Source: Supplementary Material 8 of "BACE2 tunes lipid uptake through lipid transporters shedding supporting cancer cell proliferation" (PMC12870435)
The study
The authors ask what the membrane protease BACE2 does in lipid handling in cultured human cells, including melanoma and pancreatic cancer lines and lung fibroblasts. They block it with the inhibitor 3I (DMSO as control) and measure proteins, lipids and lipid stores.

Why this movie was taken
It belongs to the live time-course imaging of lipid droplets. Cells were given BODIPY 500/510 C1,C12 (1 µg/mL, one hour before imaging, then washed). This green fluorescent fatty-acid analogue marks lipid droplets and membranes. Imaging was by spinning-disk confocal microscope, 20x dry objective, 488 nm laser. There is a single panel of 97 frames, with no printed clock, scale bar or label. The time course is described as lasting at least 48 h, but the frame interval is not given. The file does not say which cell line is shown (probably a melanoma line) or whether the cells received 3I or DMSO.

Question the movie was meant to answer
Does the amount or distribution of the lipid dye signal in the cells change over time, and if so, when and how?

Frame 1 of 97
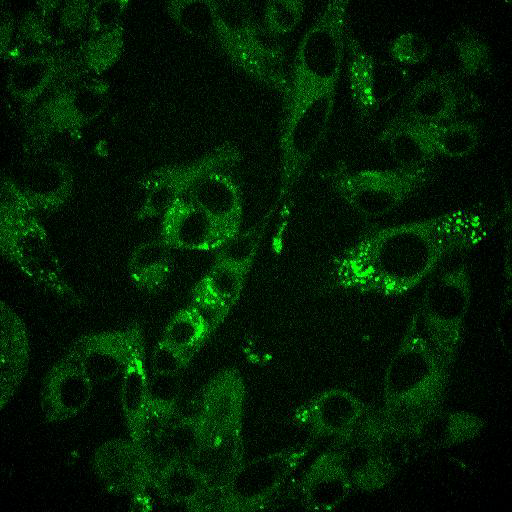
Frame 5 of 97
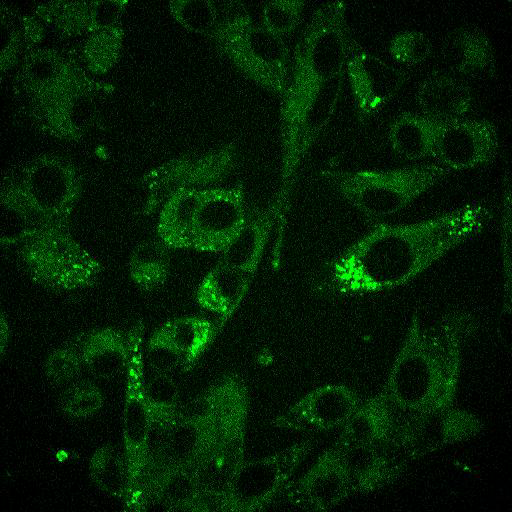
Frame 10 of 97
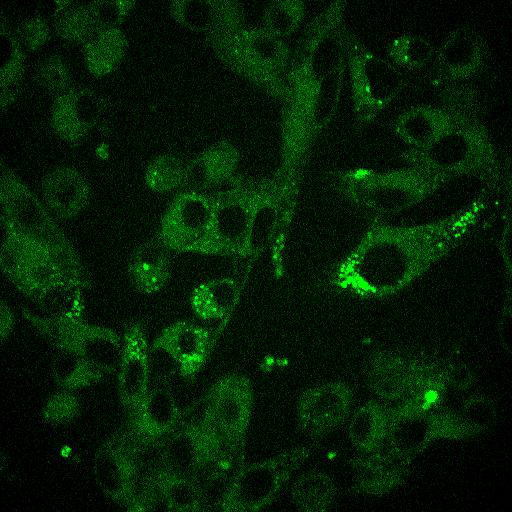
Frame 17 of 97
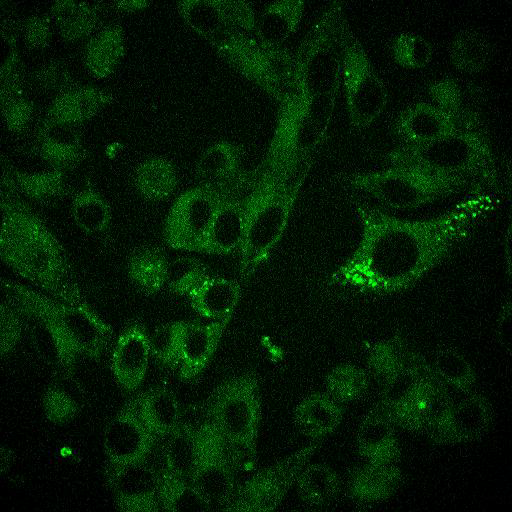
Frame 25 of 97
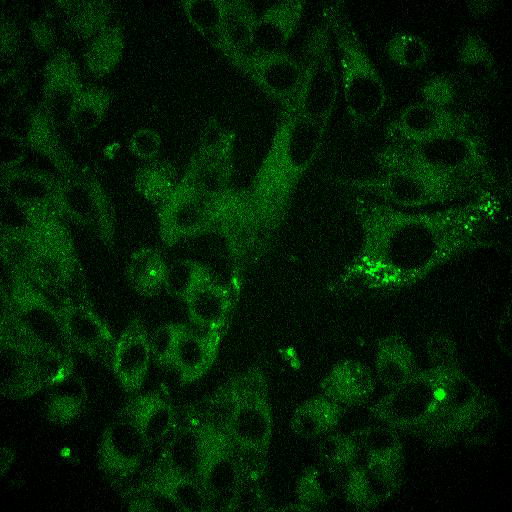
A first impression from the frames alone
Diffuse dye does not thin out as covered area grows, although no dye is added after the wash. Seen and previously measured: bright puncta fall by over 90% per cell area by the end, typical diffuse signal per cell area changes little, and covered area rises from about 46% to 73% of the field. Inference: constant signal over more area means total diffuse signal in the section rises, whereas division, efflux and bleaching should dilute a fixed pool. Established: the BODIPY group survives chain shortening, and densely packed BODIPY can self-quench, so stored dye could return to membranes and become more visible. Alternatives are dye left in serum or on plastic, cells entering from outside the field, flattening of cells into the section, autofluorescence, or display rescaling. Reading stable diffuse signal as no change could therefore miss a real transfer from stores to membranes.

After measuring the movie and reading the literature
Background dye stays bright as cells spread
As cells spread over more of the dish in one movie, their faint overall dye glow stays as bright as at the start although no dye is added, but the movie cannot tell whether this dye came from the shrinking fat droplets, from outside the cells, or simply from more cell material entering the thin imaged slice.

Biological question: cells were loaded with a fluorescent fatty acid and washed. As they spread, does the dye thin out, or do droplets feed it back into membranes?

What could not be tested comes first. There is no depth stack, unlabelled control, lipid separation or stated treatment, so the dye's source is unknown.

What is seen, in 1 of 2 movies: sharp spots fade by about 90% per cell area, the cytoplasmic glow keeps its brightness (38.9 to 43.1 where cells were present throughout), and cover grows from half to three quarters of the field. New areas glow like old ones. The noise-to-brightness relation is unchanged, so the file was not progressively rescaled. The observation stands here. In the companion movie spots fall 54%, but the glow weakens slightly, new areas are dimmer and the total is flat. Cell density differs greatly, so the contrast cannot be assigned to the inhibitor.

The proposed transfer remains possible but is not shown. My first estimate undercounted droplet clusters. A wider measure finds that by frames 59-63 bright material in the main movie had lost 0.52 units while the rest gained 1.45, so transfer could supply at most about a third. About two thirds of the rise in total signal came later, and transfer alone cannot raise a total unless stored dye was quenched. Late bright cytoplasm also enters this wider measure, which returns to its starting value. Against my reading, the companion movie is nearly balanced: bright excess lost 0.83 and the rest gained 0.70. Timing fits less well: only 45% of the early loss had reappeared by frames 35-39.

In the one droplet-rich cell followed, spot excess fell from 168 to 35 and total from 409 to 277. The rest rose from 242 to 295 by frame 36, then returned to 243 by frame 59. So 1 of 1 cell kept none of the dye as extra glow in the section, though a passing handover is possible; it had also widened.

A thin section is not a closed account. One lone cell in the companion movie nearly doubled its in-plane signal as it widened, with no cell joining it. In the main movie cover near the border nearly doubled. My inference is that growth, flattening and entry, with residual dye or autofluorescence, explain most of the gain.

The paper reports droplet loss (Fig. S4C) and uptake (Fig. 6C); no opened figure plots the diffuse pool. Transfer of preloaded BODIPY from droplets to membranes is published, with a control, in infected HeLa cells (PMC6128640). What is left as new is an uncontrolled example, so interest is low.

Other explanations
1) Droplet dye returns to membranes: about 25% as the main cause in this movie, about 60% that some occurs. For: published precedent (PMC6128640). In movie 7 bright excess falls 1.25 to 0.42 (-0.83) while the rest rises 1.93 to 2.62 (+0.70), total nearly conserved. In the single main-movie cell the remainder rises 242 to 295 by frame 36 as puncta excess falls 168 to 72. Main-movie frames 35-39 to 59-63: excess -0.20, rest +0.20. Against: in movie 7 only 45% of the loss is recovered by frames 35-39 (-0.62 against +0.28), and the late rise (+0.33) comes with little further bright loss (-0.07). In the single cell the remainder returns to 243 and total falls 409 to 277. In the main movie 1.85 of the 2.78 rise in cell total comes after frames 59-63, when sharp puncta are already down about 75%; but the diffuse total gains about half before then. Self-quenching is unmeasured.
2) Residual dye taken up from serum or plastic: about 35% as a sizeable contributor. The paper reports more uptake with 3I; treatment of this file is unknown.
3) Autofluorescence as a sizeable share: about 30%. No unlabelled control; dim new area in movie 7 is against it being everything.
4) Cell entry and flattening: very likely contributors, share unknown.
5) Progressive display rescaling: under 3%. Haze: minor.

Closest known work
Nearest: PMC6128640 (opened): HeLa cells loaded 1 h with BODIPY 500/510 C4/C9, washed and chased without dye; after poliovirus infection dye moves from droplets to membranes. Same idea, similar dye; differs in infection, 6 h chase and a mock-infected control. Left as new here: only an uncontrolled 97-frame example of constant diffuse brightness over growing area.
PMC4849650 (opened): BODIPY-C12 enters neutral lipids and phospholipids within 30 minutes; no long chase.
PMC8100891 (opened): the same C1,C12 dye passes from preloaded adipocytes to leukaemia cells and enters triglyceride and phospholipid; precedent for supply from outside.
PMC6667493 (opened): BODIPY-C12 in ER and droplets; concentration-dependent dimers; includes yeast and mammalian cells.
PMC9911892 (opened): review of fatty-acid exchange between droplets and membranes.
PMC12870435 (source, opened in passages): droplet loss, not the diffuse pool.

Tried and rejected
First budget from sharp puncta only (about a tenth of the gain) was rejected: dense droplet clusters were undercounted, since one cell alone held 168,000 units of excess; replaced by a check, which raised the possible droplet share to 36% by frames 59-63. Automatic outline of that cell merged with neighbours; outlines were redrawn by hand. Moving debris failed as a brightness standard. The lone oval cell was tracked for only 4 frames. The first combined script printed nothing. Nuclear counts (about 30 to 37-40) are incomplete and give no division rate.

